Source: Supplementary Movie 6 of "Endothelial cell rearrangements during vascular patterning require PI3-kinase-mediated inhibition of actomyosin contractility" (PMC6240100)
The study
The authors block the lipid kinase PI3Kα, with the selective inhibitor GDC-0326 in zebrafish embryos and by endothelial gene deletion in mice, and examine how endothelial cells behave as vessels form.

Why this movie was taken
It is the inhibitor-treated counterpart of a control movie (Supplementary Movie 5). It is a lateral view of a living, anaesthetised Tg(UAS:EGFP-UCHD)ubs18; Tg(kdrl:mCherry-CAAX)s916 embryo kept in 50 µM GDC-0326 from 27 hours post fertilization (hpf); filming starts at 30 hpf. The methods say inhibitor experiments were done in a p53 morpholino background. Red (mCherry-CAAX) marks endothelial cell membrane; green (EGFP on the F-actin binding domain of utrophin) marks the actin cytoskeleton. Intersegmental vessels grow from the dorsal aorta (bottom) towards the dorsal side, where neighbouring sprouts normally join into the dorsal longitudinal anastomotic vessel. Single panel; confocal stacks every 15 min; the printed clock runs from 0.00 to 4.75 h. No scale bar in the frames.

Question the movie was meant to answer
With PI3Kα inhibited, how do neighbouring sprouts and their tip cells behave over time, including any contacts between them?

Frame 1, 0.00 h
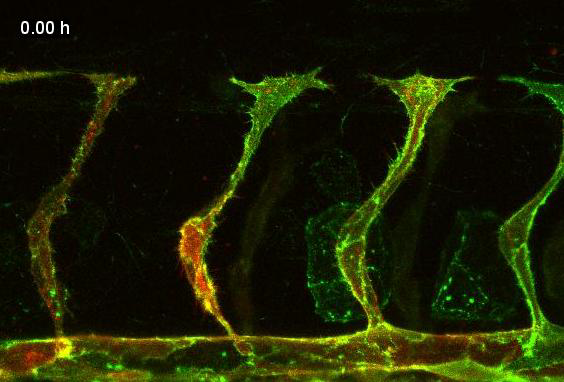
Each intersegmental vessel is a short chain of endothelial cells: a tip cell leads, and stalk cells behind it keep the sprout joined to the dorsal aorta. Normally VEGF draws the sprout dorsally, and at the top the tip cell spreads forward and backward along the body axis. Its filopodia meet those of the neighbouring tip cell, and a junction forms at the contact. The cells then enlarge that contact by moving over one another, building the dorsal longitudinal anastomotic vessel. PI3Kα makes PIP3 downstream of VEGF receptors and so can influence actin, contractility and junctions. The test is which of these steps still work without its activity.

After three hours in inhibitor, the sprouts have already reached the dorsal level, so any defect would have to show in what follows. Their tip cells have branched into T shapes edged with UCHD-labelled filopodia. Clear gaps still separate the fully visible neighbours, but a thin unbroken strand runs from the first tip cell out of the field, so that cell has probably already met its unseen neighbour. In the second sprout, an mCherry-rich stalk region sits below a UCHD-rich tip, probably different cells with unequal reporter expression. That narrow stretch between them is worth following, because it shows how the cells are arranged along the stalk.

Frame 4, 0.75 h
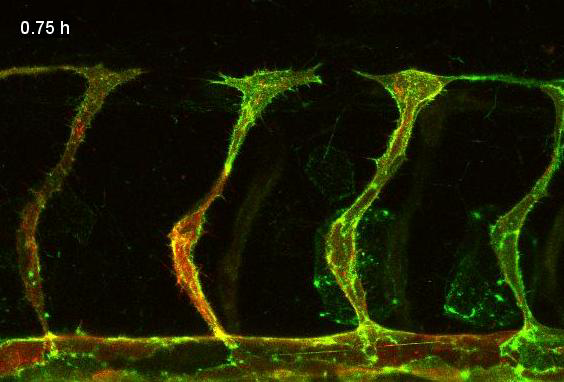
Neighbouring tip cells can still find each other with PI3Kα inhibited: the third and fourth sprouts, separated at the start, touch by about 0.25 h and by 0.75 h are linked by a thin UCHD-labelled bridge. Filopodial searching and first contact therefore survive, although these markers cannot confirm a mature junction or show a lumen. The second and third tip cells come close at about 0.50 h, but a gap remains between them at 0.75 h, so protrusion does not guarantee lasting contact.

In the second sprout, the UCHD-rich tip cell now ends at a sharp, UCHD-bright boundary well up the stalk, with only a slender mCherry-rich stretch below it. Probably the tip cell's rear is withdrawing dorsally while the stalk cell is drawn out or elongates after it, shortening their overlap. The bright spot may be actin concentrated at their shared junction. Whether the cells still overlap enough to stay joined is the thing to watch.

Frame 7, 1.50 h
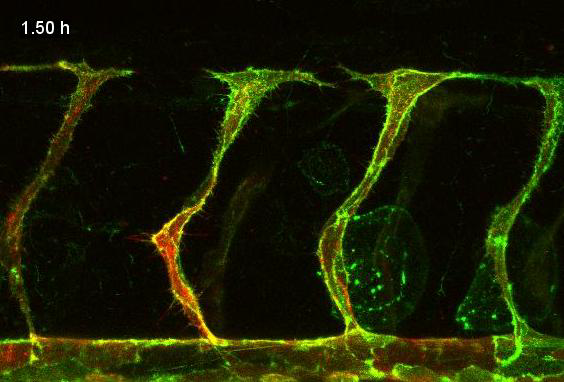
The tip cells' contacts are progressing unevenly. The third and fourth sprouts have kept their bridge throughout, and the third tip cell now tapers broadly into it, so this contact is stable enough to be reinforced without full PI3Kα activity. Between the second and third sprouts, tip-cell processes extend until they almost meet at 1.50 h, but no continuous link is clear. The first and second sprouts remain well apart despite active filopodia, so the search succeeds only locally.

The second sprout stays continuous. Its sharp UCHD boundary persists to about 1.25 h, then gives way to UCHD-labelled edges running down the neck, which argues against the steady rear withdrawal I suggested earlier; the tip cell may instead still overlap the stalk cell. That mCherry-rich stalk cell becomes slimmer and more sharply bent, and carries long filopodia at the bend, like those it already bore at 0.25 and 0.50 h, so stalk protrusion recurs here rather than starting now. Probably the cell is being stretched and remodelling its shape while remaining attached to the aorta. Membrane and actin labels alone cannot resolve the junction.

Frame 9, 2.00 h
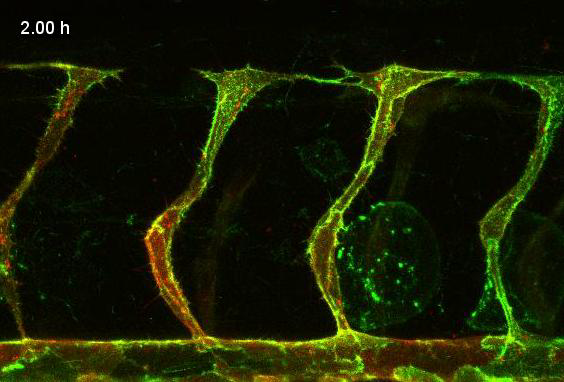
The second and third tip cells now make contact, so with PI3Kα inhibited, filopodial searching can still yield a link after failed approaches. At 1.75 h a thin strand already spans the gap, forking near the third tip cell. By 2.00 h it still holds and its main cord is thicker and richer in UCHD. Several filopodia probably touched and one or two were reinforced with actin; whether a junction has formed or will last is not yet clear. The older bridge to the fourth sprout persists, while the first and second tip cells come no closer.

Below, the second sprout's stalk cell withdraws most of the long filopodia at its bend and takes on a smoother curve. The neck above it, still pinched at 1.75 h, has broadened by half by 2.00 h, probably as cells shifted along one another.

Actin now marks cell arrangement along two other stalks. In the third sprout, two UCHD-bright bands bracket a slender mid-stalk segment about a quarter of the stalk long, probably the two ends of a tip-stalk overlap or a cell between them. In the fourth, paired UCHD lines rise from the aorta and close in a rounded upper end just below the bend, which suggests a cell boundary rather than mere cortical edges.

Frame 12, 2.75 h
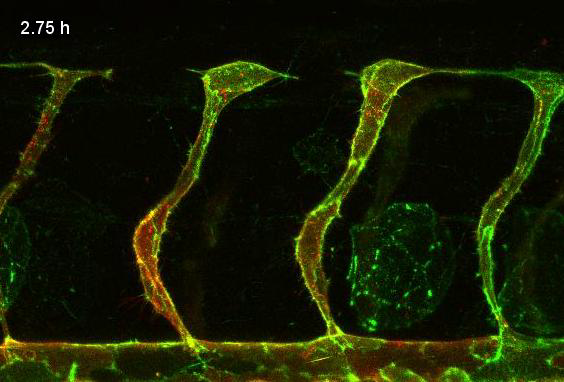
The second and third tip cells lose their new contact, so with PI3Kα inhibited, touching and actin-rich linkage were not enough to hold these neighbours together. The strand is already broken by 2.25 h. Both cells then draw back their processes, widening the gap to over a quarter of the distance between the sprouts, and round into compact, smoother-edged heads. Probably actomyosin tension overcame a weak adhesion. Excess contractility could explain this, but normal filopodial turnover could also break a link, and myosin is not labelled.

The third and fourth tip cells remain joined. The third cell's taper reaches further along the bridge, while the stretch nearer the fourth cell thins to a thread.

All stalks stay attached to the aorta, but the third sprout is rearranging. The two UCHD-bright bands on its stalk move toward each other, cutting the slender segment between them from about a third of the stalk at 2.25 h to a fifth at 2.75 h. If they mark the ends of a tip-stalk overlap, that overlap is shrinking, whereas junctions between these cells normally elongate as the dorsal vessel forms (PMC6119192). In the fourth sprout, the narrow stretch below the bend broadens slightly and its closed UCHD boundary reaches a little further from the aorta.

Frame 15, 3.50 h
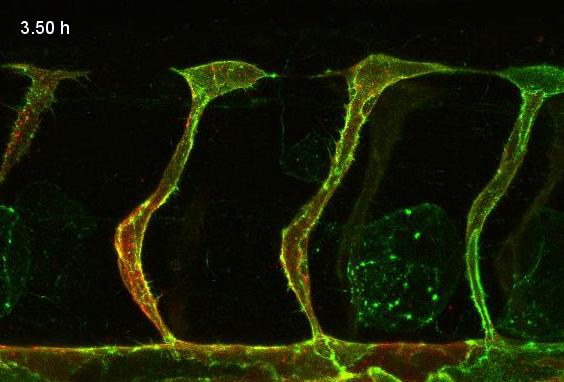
The second and third tip cells resume searching after losing their link, so the retraction did not end their protrusive activity. The second cell draws its leading process back to a blunt point by 3.25 h, when the gap is widest, about a third of the distance between the sprouts. By 3.50 h it carries a short, UCHD-bright tip, and the third cell sends a thin process toward it. Only a faint, interrupted trace lies between them, so I would not call this renewed contact.

The third and fourth tip cells keep their link, and the third cell's body now tapers much further along it, leaving a shorter thread. The fourth tip cell also spreads into a flatter head. Probably the cells are advancing along an adhesion that survived.

In the third sprout, the two UCHD-bright bands keep converging: the segment between them is about an eighth of the stalk at 3.00 h, and by 3.50 h a single bright, narrow waist remains. Probably tip and stalk cells have lost most of their overlap there; a small intervening cell portion being squeezed out is also possible. In the fourth, the closed pair of UCHD lines still runs from below the bend to the aorta with little change in length. All stalks remain continuous.

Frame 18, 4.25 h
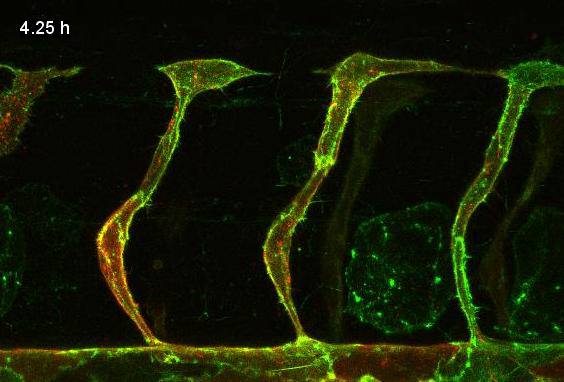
The second and third tip cells touch again and fail again. Their processes draw out toward each other and a hair-thin strand spans the gap at 4.00 h, but by 4.25 h it has parted, leaving two tapered points. Searching therefore persists with PI3Kα inhibited, while this pair repeatedly fails to hold its contact, probably because adhesion is too weak for the tension on it. Zebrafish depleted of VE-cadherin likewise touch and detach several times (PMC2685470), so weak adhesion alone could suffice.

The third and fourth tip cells stay linked. Their bridge still narrows to a UCHD-poor thread, but its ratio of mCherry to UCHD now matches the third cell rather than the fourth, so the third cell's process probably spans most of it.

In the third sprout, a thick UCHD-bright collar stands at mid-stalk by 4.25 h, with a broad segment above and a slender one below. Probably actin is concentrated where successive cells meet over a short overlap; a fainter band where the slender segment meets the bend leaves the exact arrangement open. The fourth sprout's closed UCHD boundary persists below its bend. Every fully visible stalk remains continuous.

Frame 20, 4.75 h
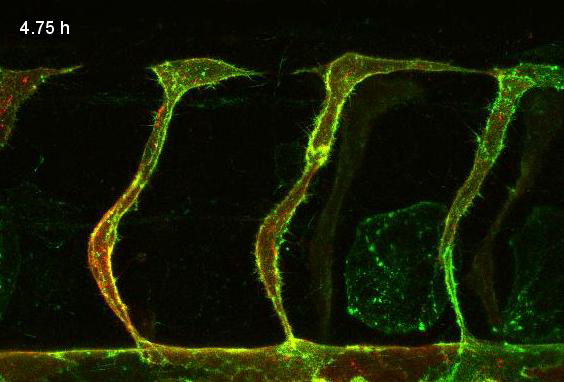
The third tip cell extends further along its link with the fourth: by 4.75 h its UCHD-edged process tapers almost to the fourth cell, leaving little of the bare thread. An mCherry-rich patch sits where the bridge meets the fourth cell from 4.50 h, perhaps the third cell's front arriving there. Probably the cells are advancing along their surviving adhesion, so partial anastomosis proceeds with PI3Kα inhibited. The second and third tip cells end the movie apart. The second's leading end bears several fine filopodia and the third's short process reaches toward it, narrowing the gap again, so what this pair lacks is a lasting hold, not searching.

Along the stalks, the third sprout keeps its UCHD-bright collar above a slender segment, consistent with a short cell overlap that is not lengthening. In the fourth sprout, the paired UCHD lines draw together and their closed upper end lies somewhat nearer the aorta, so this boundary is not elongating either. Excess actomyosin tension limiting cell rearrangement would fit both the lost contacts and the poor overlap, but this movie measures neither tension nor junctions. All fully visible stalks stay attached.

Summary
Intersegmental vessels grow as chains of endothelial cells: a tip cell explores with actin-rich filopodia while stalk cells keep the sprout attached to the aorta. Neighbouring tip cells normally join, then rearrange along their shared contact to build the dorsal vessel. With PI3Kα inhibited, sprouts had already reached the dorsal level at 0.00 h, and their tip cells were branched and searching. The third and fourth touched by about 0.25 h and stayed linked to 4.75 h, as the third cell's process extended along a thinning bridge. The second and third were in contact at 1.75 and 2.00 h, parted by 2.25 h and were compact by 2.75 h. They searched again, bridged the gap by a hair-thin strand at 4.00 h, and parted by 4.25 h. The first and second never visibly met. In the third sprout's stalk, two UCHD-bright bands converged from about a third of the stalk apart at 2.25 h to a single waist by 3.50 h, probably a shrinking overlap between successive cells. Fully visible stalks stayed continuous. Weak adhesion or excess actomyosin tension probably limits contact, but neither was measured.

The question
Tip cells keep extending filopodia and can find neighbours with PI3Kα inhibited, but holding a contact is unreliable. The second and third cells are joined at 1.75 and 2.00 h, separate by 2.25 h, bridge again at 4.00 h and are apart from 4.25 h to the end. The third and fourth remain joined from about 0.25 h, and the first keeps a strand to a neighbour outside the field, so anastomosis is impaired or delayed rather than abolished. In the control movie, sprouts start shorter, yet all four visible pairs are joined by 2.75 h, none later separates, and a thick continuous dorsal vessel has formed by about 5.5 h. The movie answers the question partly. It shows the behaviour clearly, but only three complete pairs are followed in one embryo, and frames 15 min apart can miss brief contacts. Attributing the instability to PI3Kα needs more embryos; the cause needs junction and myosin markers.

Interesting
One tip cell, the third, keeps one contact while repeatedly losing another. Stability may therefore be set locally, by adhesion or by the partner cell, rather than by that cell's overall state. I am confident of the pattern, less so of the meaning. VE-cadherin depletion also makes tip cells touch and detach repeatedly (PMC2685470), so VE-cadherin and ZO-1 reporters with faster imaging would be a direct test.

The third sprout's converging UCHD bands suggest that cells in the stalk lose overlap while the tip cell also fails to keep a neighbour; normally junctions elongate as cells move over each other (PMC6119192). The convergence is clear; that the bands are junction ends is a guess, and a fainter second band is visible again at 4.25 h. A junction reporter with mosaic single-cell labelling would test it, and mild ROCK inhibition would ask whether tension is the cause.

The second sprout's mCherry-rich stalk cell bears long filopodia at 0.25 to 0.50 h and again around 1.25 to 1.50 h, most of which are gone by 2.00 h. Stalk cells may briefly regain exploratory behaviour while being reshaped. Control stalks also carry filopodia, so this need not reflect the inhibitor. A Notch reporter in single labelled cells, compared with controls, would test it.

